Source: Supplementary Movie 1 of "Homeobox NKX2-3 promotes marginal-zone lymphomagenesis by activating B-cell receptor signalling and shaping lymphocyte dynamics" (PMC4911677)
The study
The authors made transgenic mice that express human NKX2-3 in lymphocytes (Eμ-NKX2-3) and compare their B cells with wild-type (WT) B cells at several ages, including how the cells adhere and move.

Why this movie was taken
It is the 6-month-old mouse sample in an age series. B cells purified from spleens of age-matched mice were dye-labelled, mixed 1:1 and settled on an artificial planar lipid bilayer containing ICAM-1, an adhesion molecule; the caption mentions no chemokine. Left panel: DIC, showing cell shape. Right panel: IRM (interference reflection microscopy, cyan background), reporting contact with the membrane. Red marks and trailing tracks are WT cells (SNARF-1); green are NKX2-3 transgenic cells (CFSE). The caption gives 15 min at 3 frames/sec and the methods one image every 8 s; these do not fit the file's 35 frames, so the real interval is uncertain. No clock or scale bar is visible in the first and last frames.

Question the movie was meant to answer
How do WT and transgenic B cells from 6-month-old mice compare in shape, membrane contact and movement on ICAM-1?

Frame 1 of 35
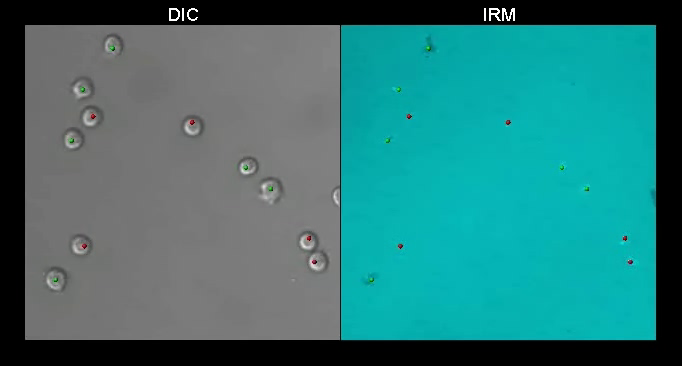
These are splenic B cells, small round lymphocytes whose main receptor for ICAM-1 is the integrin LFA-1 (αLβ2). On resting B cells LFA-1 is mostly bent and binds weakly. When signals such as chemokines activate it through Rap1 and talin, it extends, grips ICAM-1 and couples to actin, so the cell can flatten, polarise and crawl. No chemokine is mentioned here, so the experiment asks how readily each genotype adheres and moves on ICAM-1 alone, with WT and NKX2-3 transgenic cells sharing one bilayer. NKX2-3 is a transcription factor, so any effect on adhesion should come through the genes it controls, perhaps integrins or their regulators.

At the start most cells sit on the membrane without gripping it. The five marked WT cells are round and smooth, and none has a clear dark IRM patch, the sign of close membrane apposition. Of six transgenic cells, two already make small, irregular dark contacts, and two others extend a pointed or ruffled protrusion without obvious contact, so their actin is probably active before adhesion is established. An unmarked cell at the field edge also touches down, genotype unknown. The marks could hide very small contacts, and with so few cells this early difference is only a hint; migration cannot yet be judged.

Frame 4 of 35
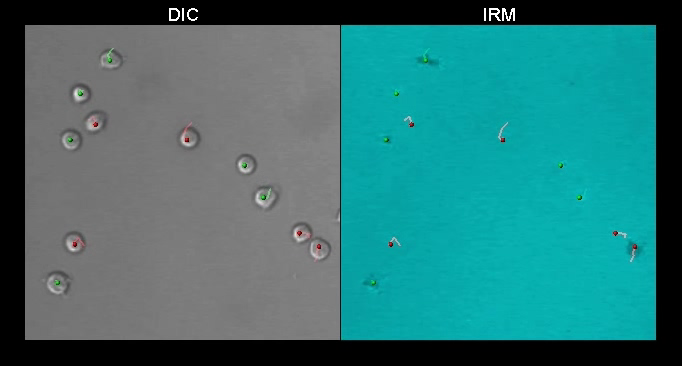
The B cells are probing ICAM-1 and gripping it only in bouts, as expected if LFA-1 switches on locally and briefly without a chemokine to sustain it. In the uppermost transgenic cell the IRM contact dwindles, then reorients and widens as the cell flattens and shifts by about two-thirds of its diameter, so adhesion is probably coupled to actin there. The lower-left transgenic cell holds its contact almost in place, while another spreads a patch and then loses most of it. The pointed transgenic cell retracts and rounds up without attaching.

WT cells are not inert. One of the right-hand pair goes from no clear contact to a dark patch under most of its body, at least as broad as any transgenic contact at this moment, and moves more than half a diameter with it. Another elongates briefly, then rounds up without contact. This weakens the early hint of a genotype difference. Several WT cells also shift without visible contact, in different directions, so a uniform flow is unlikely; loose tethering or passive jostling could explain it. Off-centre marks exaggerate some tracks, so these are not yet evidence of crawling.

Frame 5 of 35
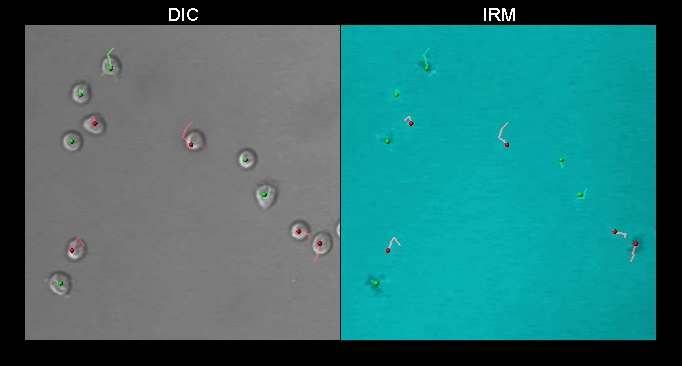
The B cells still grip ICAM-1 only in places, and a grip does not yet become sustained crawling. The uppermost transgenic cell shifts further in the same direction as before, but its broad contact shrinks to a compact dark patch flanked by brighter membrane as the cell loses its flattened outline. It is probably releasing part of its footprint while keeping an anchor, as expected if LFA-1 bonds turn over while actin pulls. This could be the start of crawling, but one step cannot show it.

The lower-left transgenic cell does the opposite: its irregular contact spreads into several lobes while the body stays put, so grip can grow without movement. The lower cell of the central transgenic pair draws out to a point without a clear dark patch, so protrusion and adhesion remain separable. The attached WT cell also holds its broad contact, which moves slightly with the cell, so lasting adhesion is not confined to transgenic cells. The upper-left WT cell becomes angular and the central one shifts, both without visible contact; weak tethering or passive drift fits better than traction.

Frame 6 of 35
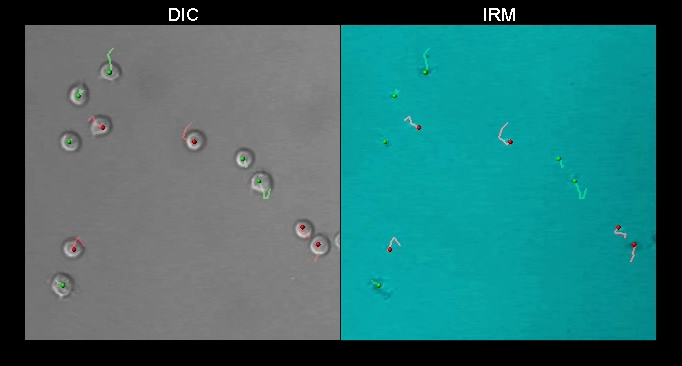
The B cells' grip on ICAM-1 is loosening more than it is becoming traction, and this happens in both genotypes. The attached WT cell keeps only a smaller, fainter contact and has a rounder outline. The uppermost transgenic cell shifts again in the same direction while its dark patch fades to a trace. The lower-left transgenic cell's contact thins and breaks into separate pieces beneath a body that hardly moves. LFA-1 bonds are probably being lost faster than they are replaced.

The lower cell of the central transgenic pair makes the largest move, more than half its diameter toward its neighbour. It moves away from its pointed end and rounds up over a faint, mottled contact. That point may therefore have been a trailing tether rather than a leading protrusion. Release and recoil, a brief crawl or a passive slide could each explain one such step. The upper-left WT cell also moves and rounds without clear contact, so displacement alone does not show migration.

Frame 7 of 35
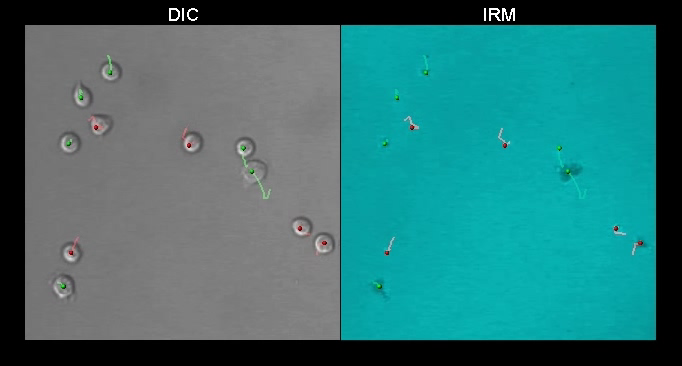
The lower cell of the central transgenic pair now commits to ICAM-1. Its faint, mottled contact becomes a broad, lobed dark footprint within one interval, while its body loses its domed look in DIC and flattens. LFA-1 engagement has probably spread with actin-driven protrusions, the brighter clefts marking membrane not yet pulled close. The cell also advances again in the same direction, which favours active crawling over the recoil or passive slide considered earlier, although most of the grip appeared after the first large step. Its upper neighbour shifts ahead of it without a clear contact of its own, so it may be being pushed.

Elsewhere adhesion stays local. The uppermost transgenic cell is round, nearly stationary and without clear contact, so its bout has ended; the lower-left one keeps its patch in place. The attached WT cell moves a little with a small contact, and the upper-left WT cell turns angular without one. One strongly spread transgenic cell is suggestive, not yet a genotype difference.

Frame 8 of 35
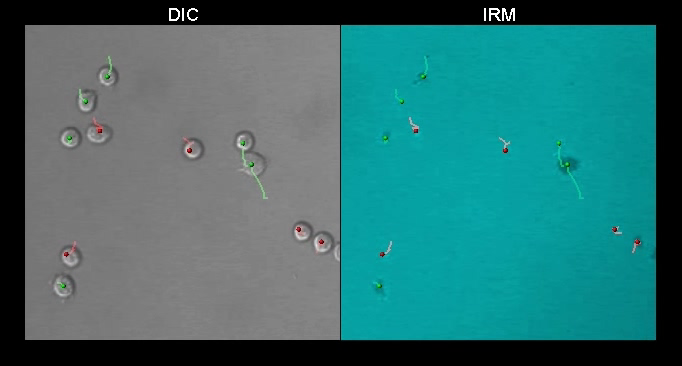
The lower cell of the central transgenic pair now turns its spread grip into movement. Its dark footprint fills in from separate lobes to a more compact, continuous patch, and moves with the flattened body by roughly a third of a cell diameter, in the same direction as before. Moving the whole contact requires new LFA-1 bonds ahead and release behind, so this supports crawling better than the earlier steps did. A thin process at its side may be a ruffle or a trailing attachment. Its round upper neighbour again shifts ahead, so pushing remains possible.

The uppermost transgenic cell seems to regain a small contact as it moves, so its adhesion may be intermittent rather than finished. The lower-left transgenic and attached WT cells keep small contacts. The upper-left WT cell broadens and shifts substantially without a clear contact; several others shift roughly its way, so passive drift may contribute. An unmarked cell entering at the edge makes contact, genotype unknown.

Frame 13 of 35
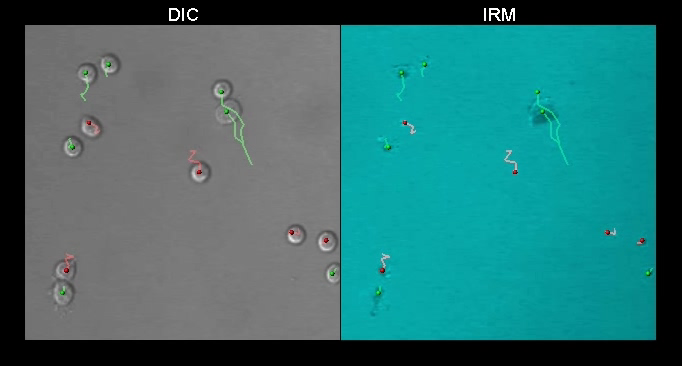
The lower cell of the central transgenic pair is now crawling persistently on ICAM-1. It travels about three cell diameters along nearly the same course while its footprint cycles: the patch shrinks and becomes mottled, respreads into a broad dark area beneath a flattened body, then narrows and widens again at new positions. Repeated LFA-1 engagement and release coupled to actin would explain this. The round upper cell keeps ahead of it without a clear footprint of its own. Most of the time the two touch, but early in the run it draws ahead across a visible gap before being caught up, so pushing can be only part of the explanation; a thin tether or weak grip of its own is possible.

A transgenic cell in the upper left reverses its earlier drift, moves more than a diameter and gains a patchy contact. The lower-left one stays anchored as its contact extends in fragments beneath thin processes.

The central WT cell also moves about a diameter, but round, without visible contact and roughly opposite to the crawling pair, which argues against one uniform flow. The difference is strengthening, though few cells carry it. The edge cell of unknown genotype is now marked transgenic.

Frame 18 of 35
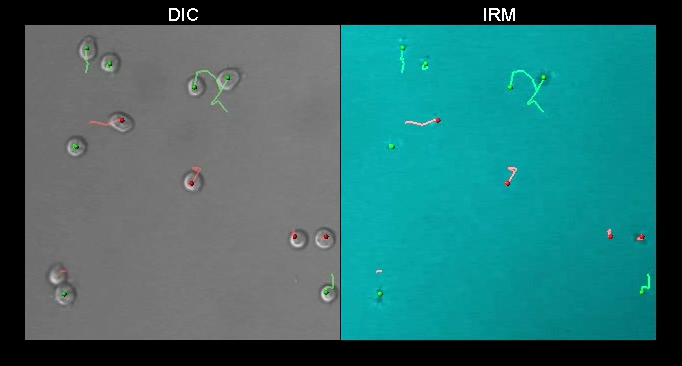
The lower cell of the central transgenic pair pauses, rebuilds its front on another side and runs off on a new course. Its broad footprint narrows and splits as the body elongates and nearly stops; it then turns sharply and covers about one and a half diameters in two intervals over a compact dark contact, much smaller than before. Sustained speed therefore does not need a broad footprint: a small LFA-1 anchor that turns over quickly may be enough. The upper cell keeps curving away and then back without a clear footprint of its own, moving over a diameter as the pair separates, so pushing cannot explain it here; a thin tether or weak independent adhesion is possible.

The upper-left WT cell now looks motile too. It ruffles, elongates and travels about one and a half diameters on a nearly straight course, with a brief dark contact near its leading side. Active crawling now fits better than drift, so the genotype contrast weakens. The rightmost WT cell regains a contact that widens to one side and then shrinks, almost in place.

The upper-left transgenic cell first spreads a front with a broader contact, then advances over a diameter in all and elongates as that contact fades. The transgenic cell at the field edge moves about a diameter over small contacts, and the lower-left one condenses its fragmented contact into a small patch.

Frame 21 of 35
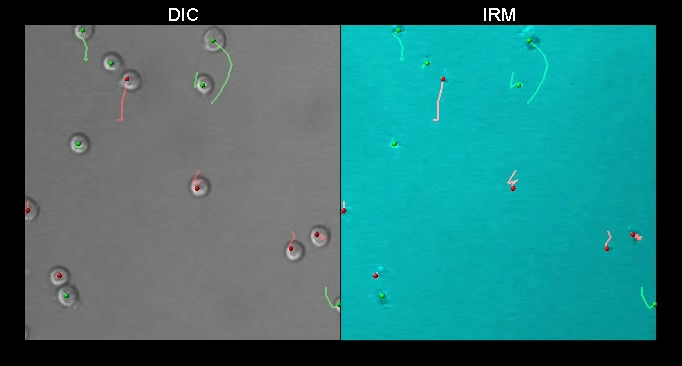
The lower cell of the original transgenic pair spreads its grip on ICAM-1 again. It flattens and throws out a broad fan, with an arc of close contact at the leading edge separated by brighter membrane from a dark patch beneath the body. Actin has probably pushed the lamella ahead while LFA-1 bonded under it. The fan then collapses into a compact patch as the cell curves onto a new course, covering about two diameters overall. Its former partner stays almost in place without a clear contact, so the two are not moving as a unit.

A second transgenic cell is crawling as well. The upper-left one flattens over a renewed contact that spreads and then shrinks, and moves about a diameter to the field edge, where it is partly cut off. Together with its earlier advance it has covered over three diameters.

The upper-left WT cell turns sharply and travels about two diameters, showing a dark contact soon after the turn that then fades from view. Its elongated body becomes rounder. Abrupt turning favours crawling, though weak tethering or sliding could carry the later steps. WT cells can therefore match this speed; the main transgenic crawler differs more in the breadth and persistence of its grip. Other WT cells shift little and in different directions, arguing against uniform flow.

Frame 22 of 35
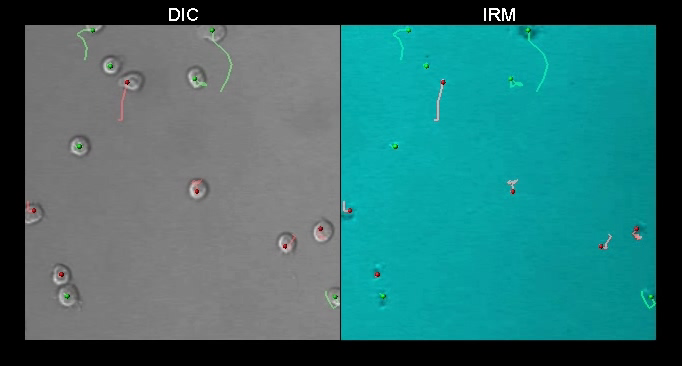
The original transgenic crawler keeps its traction on ICAM-1: it advances by nearly half a diameter toward the field edge with a broad dark footprint still beneath it, so LFA-1 bonding and release probably remain coupled to actin. The edge now cuts off part of the cell, so its full spread can no longer be judged. The upper-left transgenic cell, which had been crawling beside the same edge, is now almost wholly out of view, so the field is losing one of its motile cells and later counts will under-represent it. The crawler's former partner, nearly stationary before, elongates and shifts by about half a diameter without a clear dark contact, so weak tethering or sliding remains as plausible as crawling.

WT cells grip too. The one at the left edge moves into view, angular, with a dark contact along its lower side, and the rightmost shifts slightly with a small dark patch. The upper-left WT cell draws out sideways but barely advances and shows no clear contact, so its fast run has paused: shape change alone is not traction. Adhesion is thus shared by both genotypes; broad, sustained contact is still carried mainly by one transgenic cell.

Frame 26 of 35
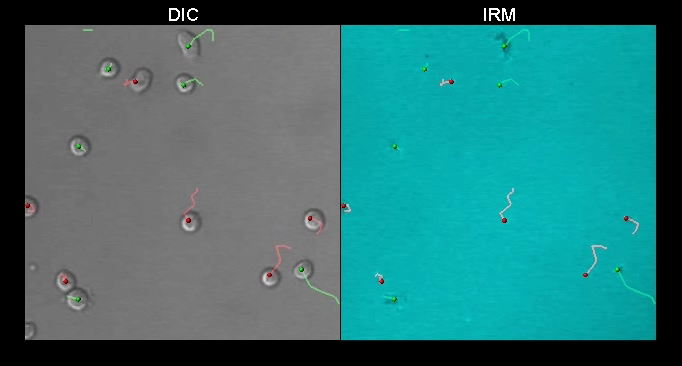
The original transgenic crawler reverses course rather than leaving: it turns at the field edge and comes back in. Its whole body is visible again, flattened over a broad dark footprint, which ends as a mottled, fragmented patch under a drawn-out body. Its front has probably been rebuilt on a new side while LFA-1 bonds kept turning over, so this cell keeps its traction through the turn.

The transgenic cell that had been moving along the right-hand edge now turns inward and travels about two diameters, starting over a compact contact. It becomes angular and then rounder as the contact fades, so its grip is briefer.

WT cells also move. The central one and the left cell of the right-hand pair each shift nearly two diameters, but round and without clear contact, in roughly the same direction; shared local drift or weak tethering fits better than crawling. The rightmost WT cell holds a real dark contact, then loses it as it shifts less than a diameter, in a different direction. Speed alone therefore separates the genotypes poorly; breadth and persistence of adhesion still favour a few transgenic cells.

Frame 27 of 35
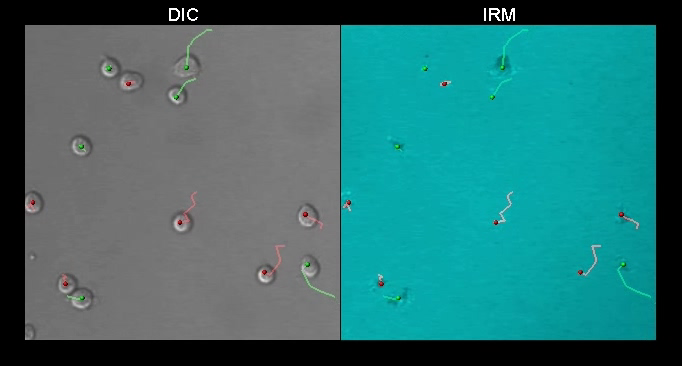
The original transgenic crawler builds a new front and drives inward. Its drawn-out body becomes a broad fan and advances about one diameter, while the mottled contact re-forms ahead as a dark patch bordered by a rippled arc. Actin has probably pushed out a lamella while LFA-1 bonds formed beneath it and older ones released. Its former partner moves about two-thirds of a diameter ahead of it, round and without clear contact, but a gap of about half a diameter still separates them. Direct pushing is therefore not shown; drift or an unseen tether fits as well.

Grip also returns elsewhere. The second transgenic cell elongates, turns sharply and regains a faint, patchy contact, so its earlier loss was a lull. The lower-left transgenic cell widens its fragmented footprint. The rightmost WT cell broadens over a renewed two-part contact, confirming that WT adhesion is also intermittent. A slight focus change could exaggerate these simultaneous gains. The central WT cell shifts less than half a diameter, still round with at most a trace of contact, so drift or weak tethering remains likely.

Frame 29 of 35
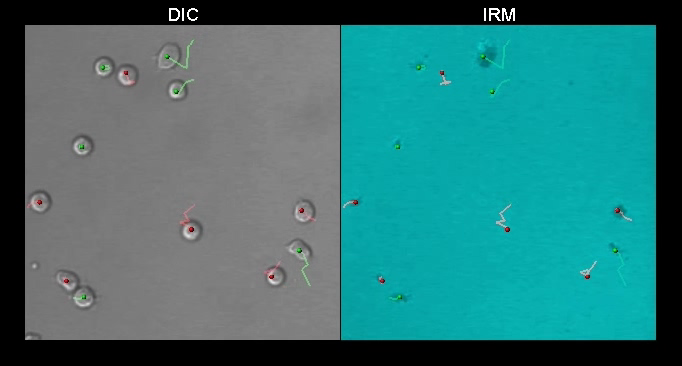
The original transgenic crawler swings its front away from its former partner, pausing briefly before it moves about one diameter on the new course. Its fan rebuilds over a broad dark patch bordered by mottled brighter membrane, so LFA-1 grip and actin protrusion probably re-form on the new side together. The partner stays round and nearly in place. The second transgenic cell moves about a diameter and now looks clearly polarised: its body tapers toward its direction of travel, over a darkening contact at the leading side.

The rightmost WT cell consolidates its two-part contact into one broad dark patch but hardly advances, so WT cells can also grip firmly without turning it into movement. The WT cell at the left edge comes fully into view over a broad contact that then shrinks to a small patch, as the cell moves less than half a diameter. The central WT cell and the left one of the right-hand pair reverse together by about half a diameter, round and without clear contact, which strengthens local drift or jostling over crawling. Contacts shrink under the lower-left and left-hand transgenic cells, so transgenic adhesion is also intermittent.

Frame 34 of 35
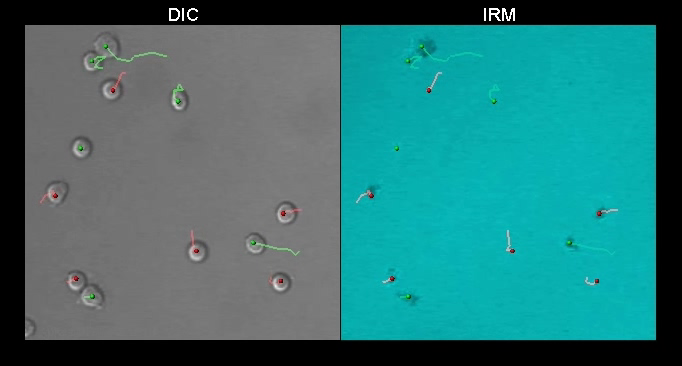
The original transgenic crawler now makes its longest sustained run of recent intervals, about three cell diameters, and it keeps a broad dark footprint throughout, so LFA-1 bonding and release probably stay coupled to actin flow. It meets the transgenic cell that was uppermost at the start and turns along its flank. That cell had widened its own contact as the crawler approached, but it loses the contact while the two touch. Competition for space or jostling could explain this; the movie does not say which. The round WT cell near its path moves aside without clear contact; a narrow gap remains visible at closest approach, so a push is possible but not shown. The second transgenic cell reverses slightly, then runs about two diameters on a steady course while its contact fades and returns.

WT cells now crawl too. The one at the left edge elongates over a newly broad contact and advances nearly a diameter, and the rightmost moves about as far over its small patch, so its earlier grip without movement was only a pause. The central WT cell shifts about a diameter without visible contact, so drift remains likely. Both genotypes can therefore crawl on ICAM-1; two transgenic cells travel farther here, but that is a small sample.

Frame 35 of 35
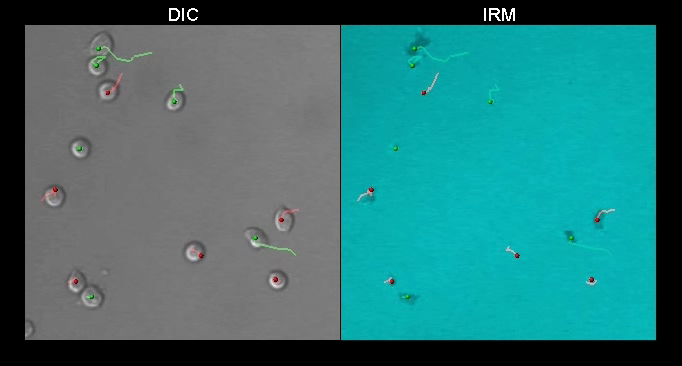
The two transgenic crawlers are still gripping ICAM-1 as the movie ends. The original one advances only slightly, but it draws out beside the transgenic neighbour it met, and its broad footprint stretches along the elongated body. LFA-1 bonds probably hold both ends while actin extends the cell. That neighbour stays round with hardly any contact. The second crawler turns and tapers over a compact dark patch at its leading side.

WT grip is just as changeable. The rightmost WT cell turns and elongates over a larger, darker contact. The one at the left edge rounds up as its contact moves from the leading side to beneath and behind the body and fades, so its advance has stalled. Round cells of both genotypes without clear contact shift slightly the same way, probably by drift.

Over the movie, both genotypes adhere in bouts and some cells of each crawl. Broad, lasting traction with long runs belongs mainly to two transgenic cells; a third crawled over three diameters before leaving the field, and others barely travel or move only without clear contact. The field therefore suggests enhanced adhesion and migration but cannot establish it, or show which NKX2-3-controlled genes would be responsible.

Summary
These splenic B cells probably grip ICAM-1 through LFA-1. They crawl when new bonds under an actin-driven front are matched by release behind. Times are frame numbers because the real interval is uncertain. If the 35 frames span the stated 15 min, one interval is about 26 s and the main crawler averages roughly 9 µm/min (assuming a 7 µm cell), near the 8 µm/min reported for WT B cells in lymph-node follicles (PMC9627044). An 8 s interval would imply about three times that, so it is less likely.

At frame 1 most cells are round, and only two marked transgenic cells show clear small IRM contacts. By frame 4 both genotypes grip in brief bouts. One transgenic cell spreads a lobed footprint at frame 7, crawls about three diameters by frame 13, turns and runs on a smaller contact by frame 18, then spreads a broad fan at frame 19. It reverses by frame 26, builds a new fan at frame 27, and runs about three diameters again from frames 29 to 34. The upper-left transgenic cell crawls over three diameters, mostly over patchy contacts, before leaving the field at frame 22. Another, marked at the edge from frame 12, turns inward and travels well from about frame 22 onward.

WT cells also move: one runs and turns over frames 13–21, and two others crawl over contacts by frame 34. Several round cells move without clear contact, probably by drift or weak tethering. At frame 35 both genotypes still grip.

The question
The movie answers it partly. Transgenic cells show the flattest shapes, broadest contacts and longest contact-supported runs (frames 7–13, 19, 27, 29–34), consistent with enhanced adhesion and migration. However, one cell provides most of this evidence and two others the rest. Other transgenic cells stay round or barely travel, such as the lower-left one, which holds a fragmented contact in most frames while moving slowly.

Four of six WT cells are mostly round with little or no contact. The other two adhere repeatedly: the rightmost shows a contact in most frames, as broad as any transgenic one at frame 4, and the left-edge cell spreads a broad contact at frames 28–31. Some WT cells match transgenic speed over short runs (frames 18–21). Apart from the fastest transgenic cells, displacement overlaps between genotypes, partly because round cells drift, so breadth and persistence of contact with movement separate them better. Six WT and seven transgenic marked cells, in one field, cannot establish the difference or its molecular cause.

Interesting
First, the transgenic cells are strikingly unequal: three crawl far while others barely move (frames 13, 21, 34). This could reflect different NKX2-3 levels, B-cell subsets or activation states. Subset is a reasonable guess, since marginal-zone B cells adhere more to ICAM-1 than follicular B cells (PMC5741619). The variation is clear here; its cause is not. Sorting follicular and marginal-zone cells, then measuring NKX2-3 and active LFA-1 alongside motility, would test it.

Second, the main crawler's fan carries an arc of close contact separated by brighter membrane from the contact under its body (frames 19, 27). Adhesion may form in separate front and body zones. I am moderately confident of the pattern, less of its meaning. Faster IRM with labelled LFA-1 and actin, plus Arp2/3 or myosin inhibition, would test it.

Third, some cells keep company. A round transgenic cell travels ahead of the crawler (frames 7–14), once across a visible gap, so pushing alone does not explain it. A WT cell stays against the lower-left transgenic cell from frame 13 to the end, and the two shift the same way by about a diameter over frames 22–34. Cell–cell adhesion or tethers are possible, but so are pushing and chance. Membrane-labelled imaging at different densities, with LFA-1 or ICAM-1 removed from one partner, would distinguish them.

